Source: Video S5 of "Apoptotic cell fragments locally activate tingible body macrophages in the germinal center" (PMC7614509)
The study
The authors use two-photon microscopy of lymph nodes in living, anaesthetised mice to study tingible body macrophages (TBMs), the cells tasked with clearing dead B cells in germinal centers (GCs).

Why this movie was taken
It is part of the description of TBM behaviour in the GC. The related figure shows a lymph node 14 days after HEL-OVA immunization. Red is tdTomato, in cells that have switched on the CD169 gene and their progeny, including TBMs and subcapsular sinus macrophages (SSM). Green is Kaede, in transferred SW-HEL B cells; some transferred B cells may be unlabelled. Blue is second harmonic signal (SHG), marking the collagen capsule. Part (A) is a rotating 3D view with the GC outlined; later parts are not seen here. The related figure pseudocolours a B cell fragment cyan; the movie may too. Stacks were typically taken every 30 s for 30-60 min; this movie's exact timing is not stated. Scale bar 100 µm in (A).

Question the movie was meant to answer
What do TBMs and their processes do over time, and how do they behave towards nearby B cell fragments?

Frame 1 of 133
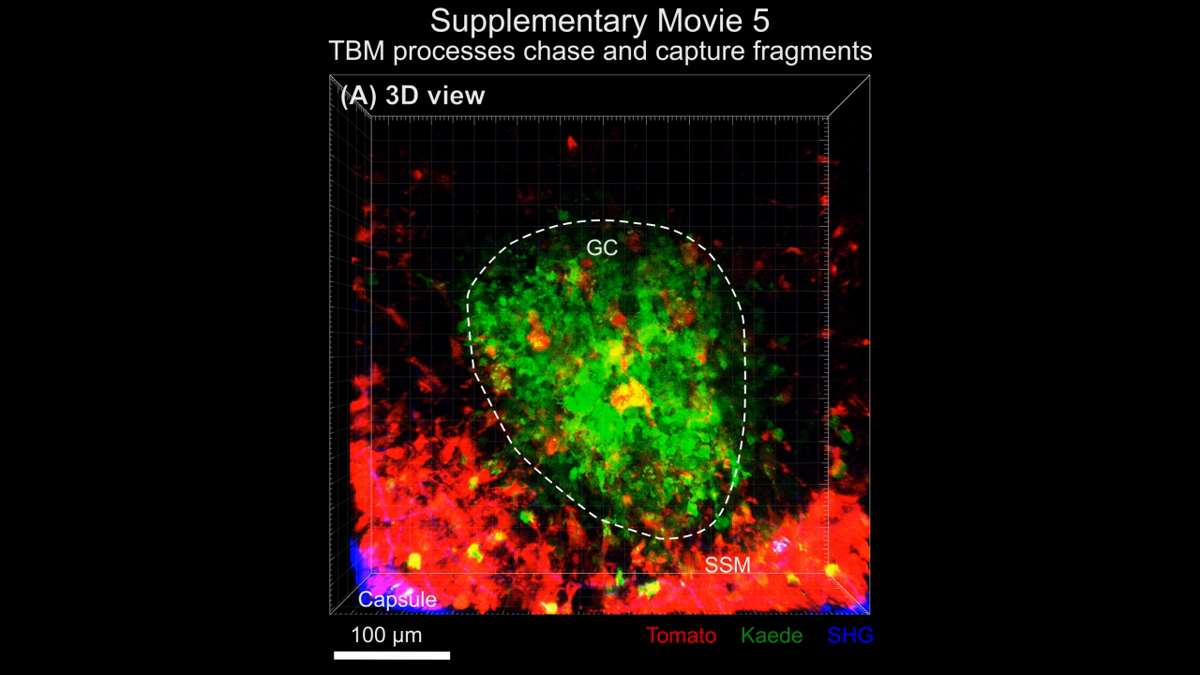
This lymph node holds a mature germinal center 14 days after immunization, where B cells proliferate, mutate their antibody genes and compete for survival. Other work shows that many die by apoptosis, and that TBMs engulf them, which likely prevents inflammation and autoimmunity [PMC8045557].

Here the Kaede-labelled SW-HEL B cells pack into a follicle-sized cluster roughly 250 µm across, with only scattered cells beyond its border. Darker gaps inside the cluster need not be empty, since unlabelled B cells and other resident cells could fill them. Tomato marks a dense sheet of subcapsular sinus macrophages beneath the collagen capsule, where such cells normally meet incoming lymph and antigen. Within the GC, Tomato-positive cells are instead spaced apart among the B cells, as expected for TBMs that each serve a neighbourhood. The most prominent, about 35 µm wide with a tapering extension, overlaps strongly with Kaede; it has probably ingested B cell material, although B cells lying above or below it in this projection could give the same overlap.

The experiment asks how TBMs reach their prey: by crawling to it, by waiting for contact, or by extending processes from a stationary body. This single view establishes the anatomy but cannot yet show motion or capture.

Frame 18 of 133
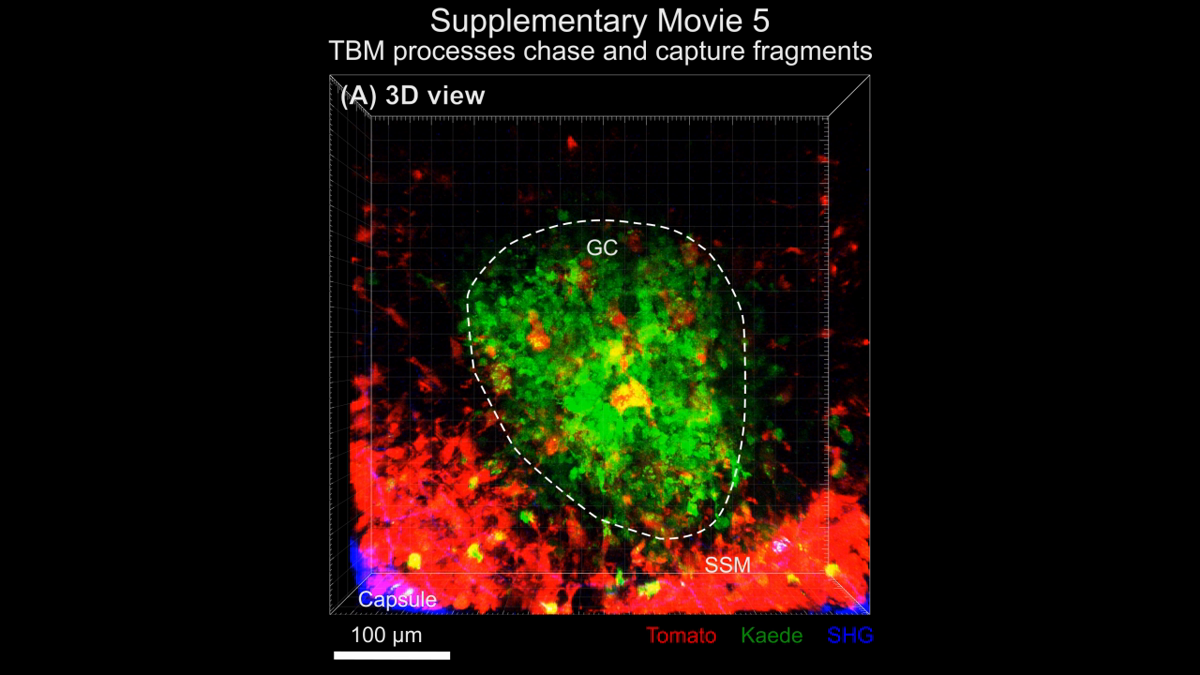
The germinal center shows no change: every TBM, B cell and subcapsular sinus macrophage keeps its place and shape. GC B cells in other work crawl several micrometres a minute, so the stillness of even these B cells suggests a single moment held on view. It therefore cannot be taken as evidence that TBMs are stationary or inactive.

The held view does offer a further clue to what TBMs contain. Near the GC's edge, a Tomato-positive cell about 15 by 25 µm carries Kaede as small speckles, finer than a whole B cell, rather than as an even overlap. This pattern fits a TBM holding several pieces of dead B cells at different stages of digestion, the "tingible bodies" that give these cells their name. Overlying B cell fragments could still mimic it, so whether the speckles lie inside the macrophage remains open.

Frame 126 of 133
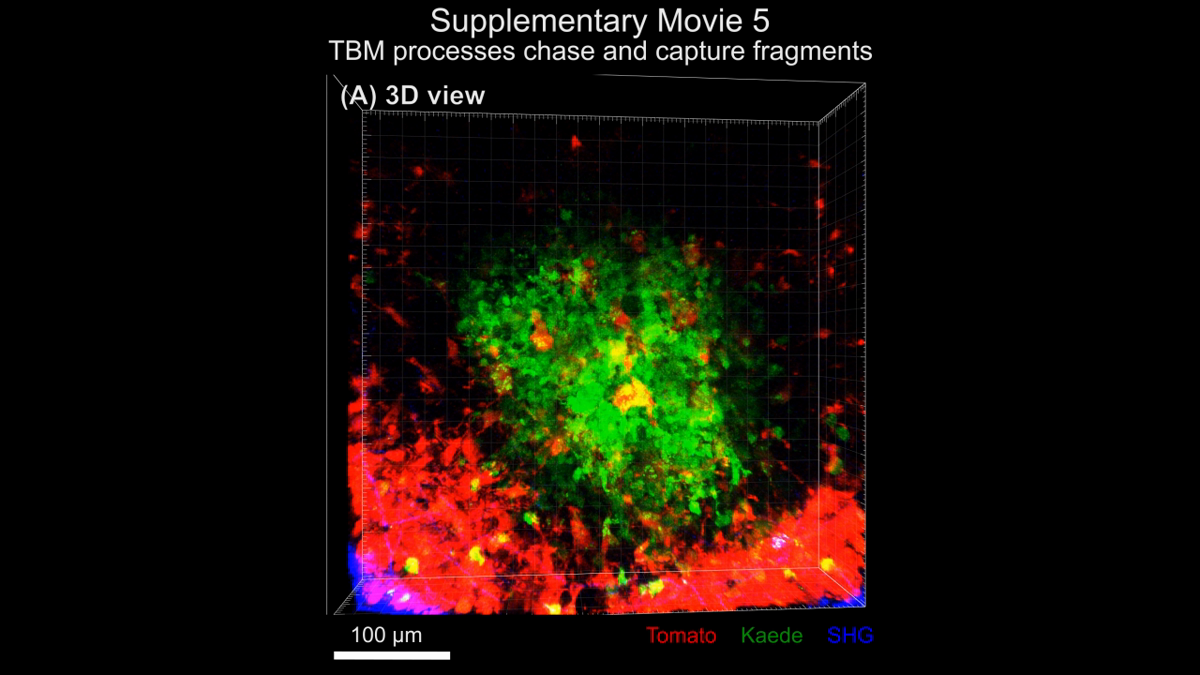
The germinal center is still at the same moment, now seen from a slightly different angle. Its B cells and TBMs keep their shapes and neighbours while the whole volume tilts together, so nothing here reports crawling, process extension or capture.

The tilt starts to test what the TBMs contain, but unequally. The large central TBM has Kaede-positive B cells all around it, so it would overlap with Kaede from any nearby angle, and its unchanged overlap says little. The speckled TBM lies at the GC's Kaede-poor border, where chance overlap is less likely. Its fine Kaede pieces turn with the Tomato body and lie around a Kaede-poor core, as expected if B cell debris packs the cytoplasm around a nucleus; so small a tilt cannot exclude pieces lying on its surface. Two thin processes leave this cell's base, a shape suited to reaching prey, though a fixed view cannot show them at work.

A rounded Kaede-negative gap, about 18 µm across, also persists among the B cells; it could hold unlabelled B cells or a Tomato-negative resident cell. The subcapsular macrophages remain a dense layer along the capsule side, broken by gaps up to about 30 µm wide, while TBMs stay dispersed within the GC. With such spacing, each TBM would probably need to reach beyond its body to clear the corpses between them.

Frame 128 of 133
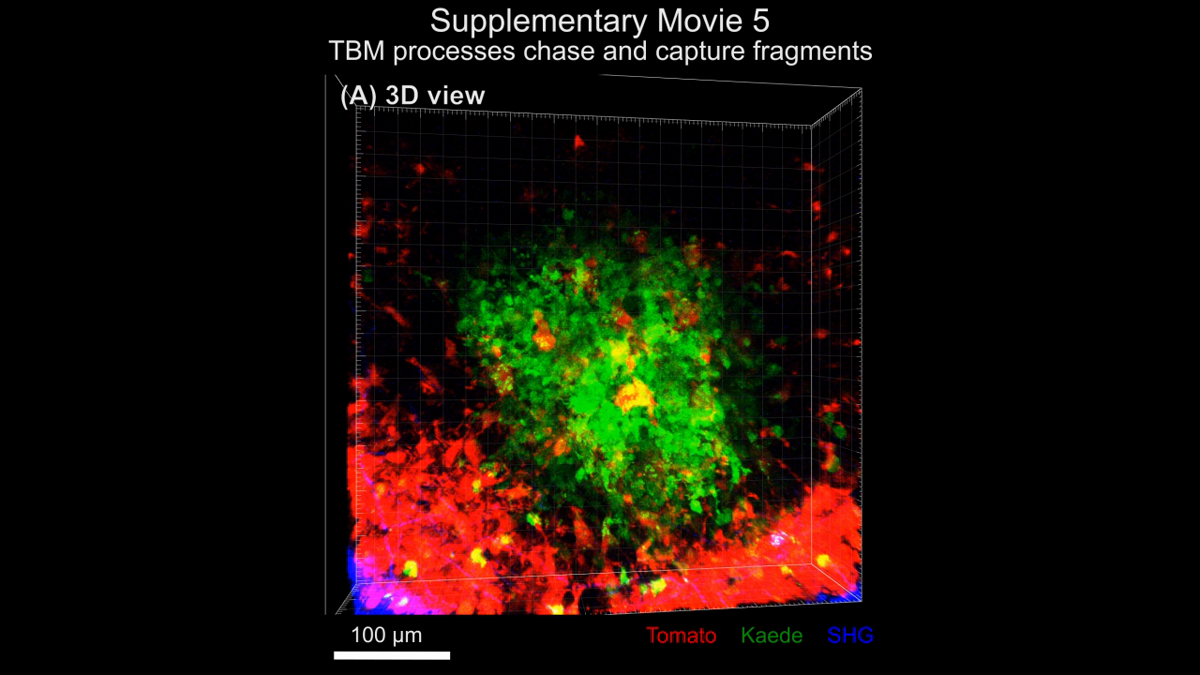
The germinal center remains at the same moment. Every TBM and B cell keeps its neighbours as the tissue turns slightly further, so no crawling, reaching or capture is shown.

The turn gives another look at the GC's capsule-facing edge. Some Kaede-positive B cells here are drawn out rather than round, the shape B cells take when they crawl in other lymph node imaging, so these were probably migrating when the stack was recorded. Just inside this edge, fine Kaede speckles lie among dim Tomato signal over about 25 µm, which could be another TBM loaded with fragments or debris not yet collected.

Within the subcapsular macrophage layer, compact Kaede-positive bodies about 12 µm across overlap with Tomato. In a sheet this dense almost any B cell would, and the turn shows that the overlap partly depends on the angle: one body near the collagen capsule now shows a Kaede-only margin beside a hole in the layer. That one is probably a whole B cell lodged in or against the layer rather than one enclosed by a macrophage. In other work GC-derived B cells enter the subcapsular sinus and make prolonged contact with these macrophages [PMC9072412], which are themselves only weakly phagocytic [PMC6413714]. Uptake is therefore the less likely reading, though the overlap alone cannot exclude it.

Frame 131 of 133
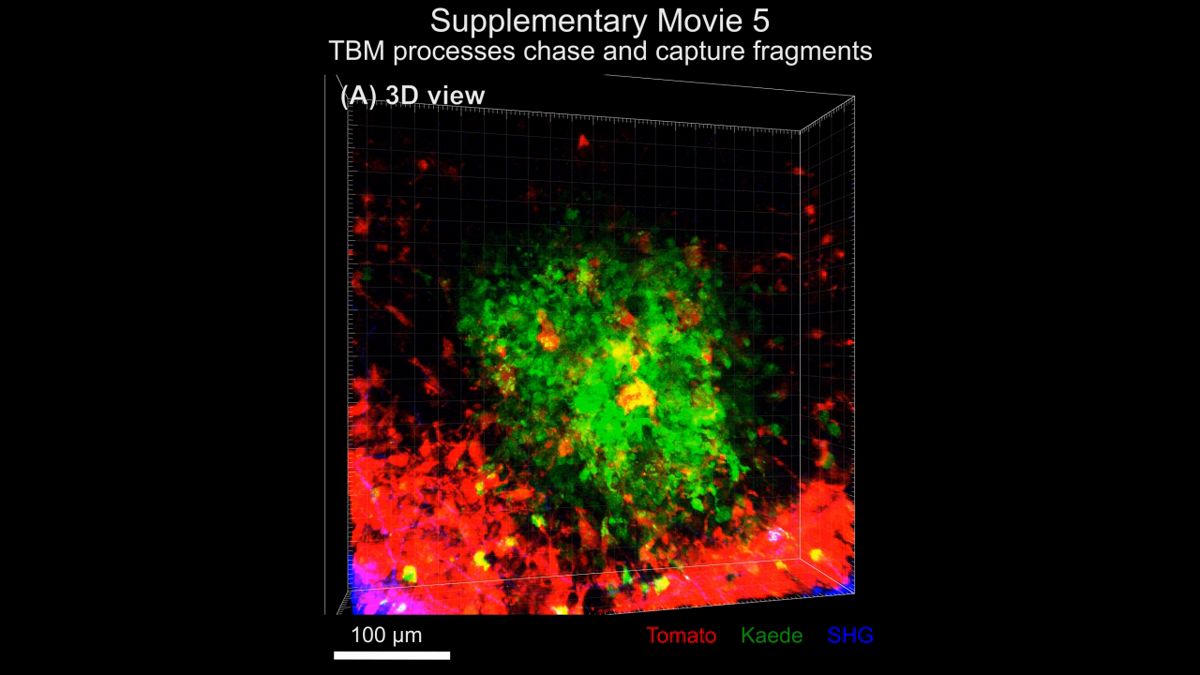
The germinal center is still held at one moment. B cells and macrophages keep their shapes and neighbours as the tissue turns further, so TBM movement and fragment capture remain untested.

The turn is now wide enough to separate some cells that merely overlap. Kaede over one mainly Tomato-positive TBM slides about 5 µm off it, so those B cells lie at another depth. Kaede within the speckled TBM and the large central TBM stays within about 2 µm of the Tomato body, which modestly favours B cell material inside or pressed against them.

B cells and Tomato-positive cells also meet outside the GC. A few rounded Kaede-positive cells about 10 µm across, the size of intact lymphocytes, lie beside Tomato-positive cells. At one end of an elongated Tomato-positive cell, about 25 µm long, a smooth, round Kaede body of about 12 µm bulges beyond the Tomato outline and looks less covered as the view turns. It is probably a whole B cell touching the macrophage rather than one engulfed.

The large central TBM still has its tapering extension, which reaches nearly 20 µm among the B cells, and the mainly Tomato-positive TBM carries a thin, curved process of similar length. These are plausible processes for probing or grasping, but a fixed shape cannot show whether they are extending, retracting or idle.

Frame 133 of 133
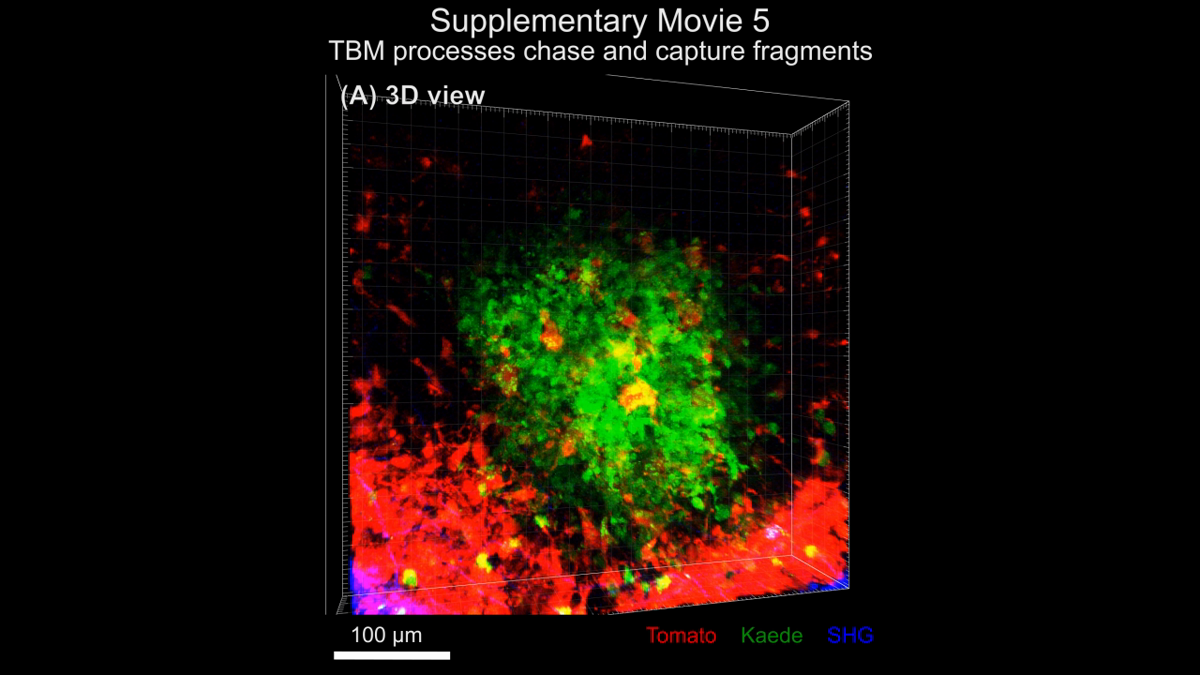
The germinal center ends this sequence at the same moment, turned only slightly further, with each TBM and B cell keeping its shape and neighbours. The TBMs are therefore mapped, but no process is seen chasing or capturing a fragment.

The view does show how the GC sits beneath the capsule. Between its Kaede-rich edge and the dense subcapsular macrophage layer lies a narrow zone, roughly 30 µm deep, with few Kaede-positive cells. It is probably filled by unlabelled follicular B cells, which form a mantle around GCs in other work. Individual Tomato-positive cells lie in this zone, some elongated toward the GC. They could be subcapsular macrophages extending into the follicle or related macrophages in place there; Tomato cannot separate these, because it marks every cell that has switched on the CD169 gene and its progeny. Their position between the two populations does not show that they are migrating into the GC to become TBMs.

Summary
A germinal center (GC) selects B cells by letting many die, and in other work TBMs engulf the remains, which likely limits autoimmunity [PMC8045557]. This movie shows the anatomy behind that clearance at a single moment, 14 days after immunization. Kaede-labelled B cells form a cluster about 250 µm across, with Tomato-positive TBMs dispersed among them. Subcapsular sinus macrophages form a dense layer with some gaps beneath the collagen capsule, separated from the GC by a Kaede-poor zone typically about 30 µm deep.

The view is held from frame 1 to frame 122, then the same volume turns gradually to frame 133. Cells keep their shapes and neighbours throughout, so no biological time passes. The turn does separate some overlaps: Kaede slides off one mainly Tomato-positive TBM, but stays with the large central TBM and the speckled TBM near the GC's edge. Those two probably hold or touch B cell material, though the turn cannot prove engulfment. TBM spacing suggests that each serves a neighbourhood, perhaps by reaching out.

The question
These frames do not answer what TBM processes do over time. The on-screen title says that processes chase and capture fragments, but that is the authors' conclusion, and no chase or capture is visible here. Frames 1 and 18 show an unchanged view, and frames 126–133 only turn it. They establish that TBMs lie dispersed among B cells, that at least three have processes roughly 15–20 µm long in projection, and that some overlap with Kaede in ways compatible with ingested fragments. They cannot show whether TBM bodies stay put, whether processes extend or retract, or whether contact leads to uptake. Time-lapse of individual TBMs is needed.

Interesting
1. TBMs differ in Kaede content. The central one overlaps strongly, the one near the GC's edge holds speckles around a Kaede-poor core, and others are mainly Tomato-positive. They may have fed at different times or on unlabelled B cells. Confidence that the patterns differ is high; that they reflect digestion is low. Single optical sections with a lysosome marker, followed over hours, would test this.

2. Cell-sized Kaede bodies lie in the subcapsular layer, and their overlap with Tomato changes with angle for some: one near the capsule gains a Kaede-only margin during the turn (frames 126–133). That one is probably a B cell lodged in or against the layer, in keeping with GC-derived B cells that contact these macrophages in other work [PMC9072412]. Others stay fully overlapped and remain open. Confidence that superposition contributes is moderate to high. High-resolution sections with membrane and apoptosis markers would separate contact from uptake.

3. Elongated Tomato-positive cells occupy the Kaede-poor zone between capsule and GC (frames 128–133). They could be subcapsular macrophages reaching inward or separate follicular macrophages. Confidence in their position is moderate, in their identity low. Tracing cell bodies, staining for current CD169 protein and long-term tracking could distinguish these.

